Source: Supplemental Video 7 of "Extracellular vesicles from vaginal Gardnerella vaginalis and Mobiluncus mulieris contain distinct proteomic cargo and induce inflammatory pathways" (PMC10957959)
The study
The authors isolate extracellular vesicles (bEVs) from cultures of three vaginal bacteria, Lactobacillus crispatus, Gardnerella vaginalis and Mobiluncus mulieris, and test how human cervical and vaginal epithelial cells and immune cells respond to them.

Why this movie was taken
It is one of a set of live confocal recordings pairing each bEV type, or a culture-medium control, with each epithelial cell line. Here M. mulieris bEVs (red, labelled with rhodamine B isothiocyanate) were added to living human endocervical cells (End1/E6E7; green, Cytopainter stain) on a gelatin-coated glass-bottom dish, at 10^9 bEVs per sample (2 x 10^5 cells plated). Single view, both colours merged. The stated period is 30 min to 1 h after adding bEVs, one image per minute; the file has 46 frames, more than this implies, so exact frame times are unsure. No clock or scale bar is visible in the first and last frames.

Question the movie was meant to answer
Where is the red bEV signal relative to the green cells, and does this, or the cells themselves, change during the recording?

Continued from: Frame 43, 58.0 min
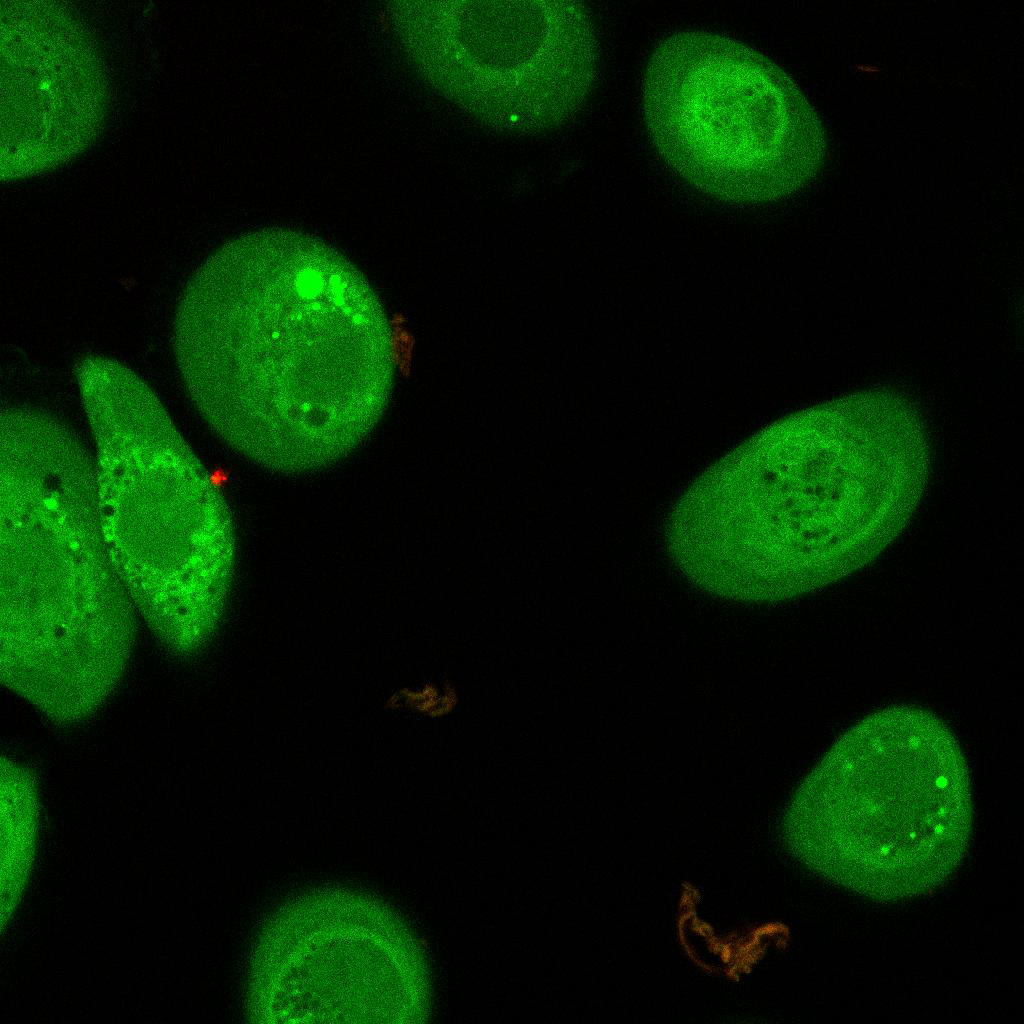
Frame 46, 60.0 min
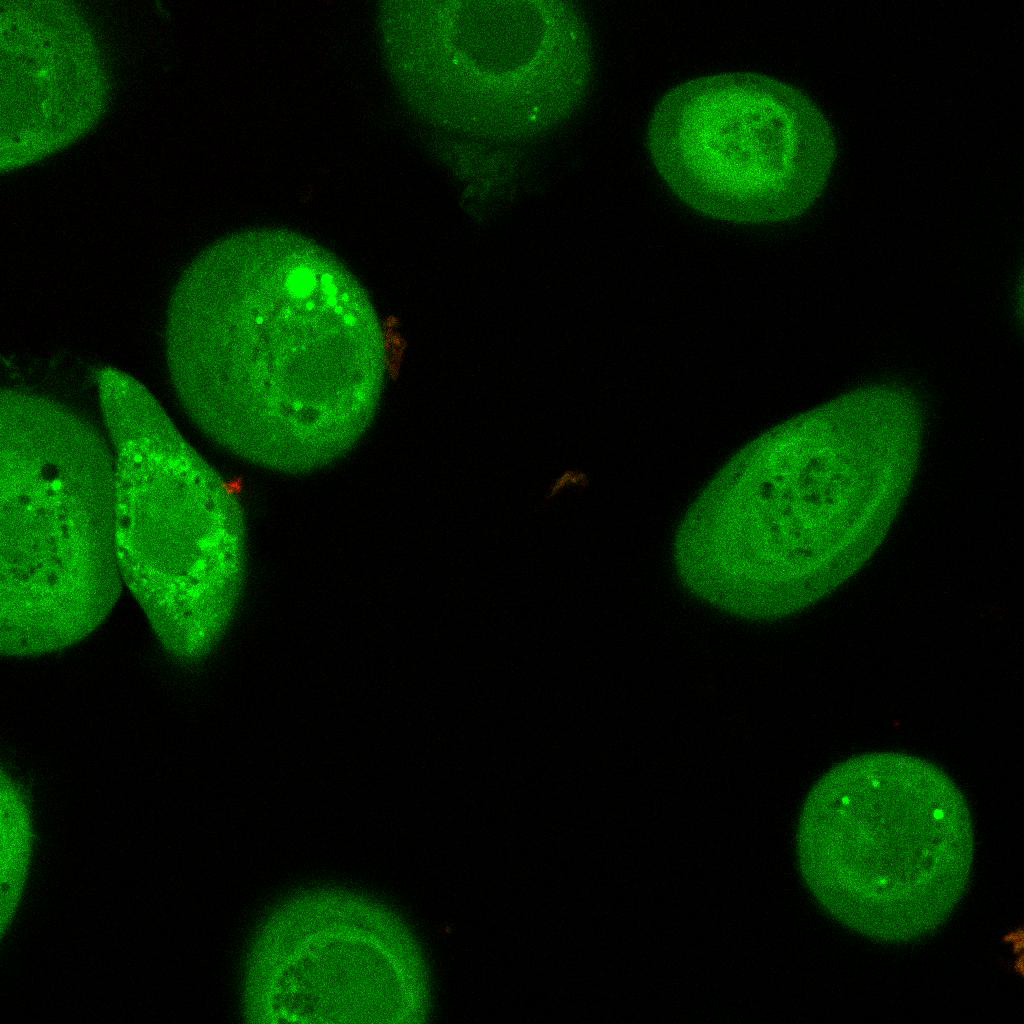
The left endocervical cell keeps advancing with the bEV clump at its front, and the two move by similar amounts. The clump has therefore come off its original anchorage, but because it sits at the leading edge, the cell could be pushing it rather than binding it. It also dims further, leaving about one-eighth of its starting rhodamine signal in plane. Bleaching does not explain this, as the central cell's clump stays bright, and no rhodamine builds up just inside the cell edge, so tilting, shedding or slipping out of plane is likelier than entry. The central cell's clump follows a retreating edge, so its case for adhesion is stronger.

The follower cell pulls in its long lower end, mostly by 59.3 min, and rounds up, shortening its contact with the left cell; this fits rear release and actomyosin contraction. The lower-right cell likewise loses its wedge point. The upper cell's fingered apron fills in again, supporting recurrent ruffling, while curled aggregates tumble and one is leaving the view.

By the end, the bEV aggregates are at cell edges or loose, with no distinct rhodamine inside cells. The cells remain intact and motile; medium-control cells also crawl, ruffle and round up, so nothing here marks a response to bEVs.

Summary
Endocervical epithelial cells normally form a barrier that senses microbes and their vesicles; here they are sparse and crawl individually, meeting *M. mulieris* bEVs as aggregates large enough to resolve. From 30 to about 48 min, the brightest aggregate stays on the cell-free gelatin while the central cell carries a fainter one at its trailing edge. Most others drift through, so they are loose, although a small speck stays beside the lowest cell's margin in most frames. The spindle cell retracts its long tail around 41–45 min, probably by rear release and actomyosin contraction, then elongates again by 60 min. The upper cell repeatedly extends an apron, seen around 34, 42, 50–52 and 60 min, consistent with cyclic ruffling. The left cell separates from its lower neighbour and nears the gelatin-held aggregate, which tilts and shifts at about 48.7 min and meets the cell edge from about 51 min. That aggregate loses a lobe by 54 min, then moves with the cell's front to 60 min. The cells remain intact and motile. Times are approximate because frame timing is unsure.

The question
Resolvable bEV signal is outside cells or at their edges throughout. The central cell's aggregate keeps its place on the retreating edge while the cell travels most of its own width, good evidence for attachment. The other relationship changes: the bright aggregate is isolated at 30–46 min, touched and smaller at 54 min, and displaced with the left cell at 60 min, by pushing or binding. No frame shows lasting internal rhodamine. The faint haze in the cells is constant in time and equals that of medium-control cells of equal Cytopainter brightness, so it is probably bleed-through. The *L. crispatus* recording of the same cell line does show internal rhodamine, including an aggregate that moves from a cell's edge to well within its outline, so resolvable uptake would have been seen here. A single plane and unresolvable individual vesicles still mean that diffuse or out-of-plane uptake cannot be excluded. The cells clearly move and change shape, but medium-control cells crawl at a similar rate, ruffle and round up too, so no response to bEVs is shown.

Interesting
First, the bright aggregate keeps a steady size until the left cell touches it, then falls to about one-eighth of its rhodamine signal by 60 min, without bleaching of the central cell's aggregate and without a rise inside the cell. The cell may be tipping it out of plane, breaking it up, or drawing it beneath itself. The change is clear, its cause is not. Test with z-stacks, an actin reporter, endocytosis inhibitors and a quench of external dye.

Second, aggregates come in two kinds: the gelatin-held one and a few brief ones are almost purely rhodamine, while the central cell's clump and many drifting ones carry Cytopainter-channel signal at a nearly fixed half of their rhodamine signal. The fixed ratio suggests one kind of material, with transferred dye, host membrane or autofluorescence as candidates. Both kinds are also in the *L. crispatus* movie but almost absent from the medium control, so they probably come with the bEV preparations. Test with single-stain and cell-free bEV controls, plus a host membrane marker.

Third, the central cell's granule cluster loosens: its largest body keeps nearly the same diameter from 30 to 60 min, while the bodies packed beside it spread into smaller satellites and the bright granule area falls by about a quarter. This argues against simple fusion and fits dispersal of dye-accumulating vesicles, or a focus change. Confidence is moderate; test with LysoTracker or LAMP1 and z-stacks.

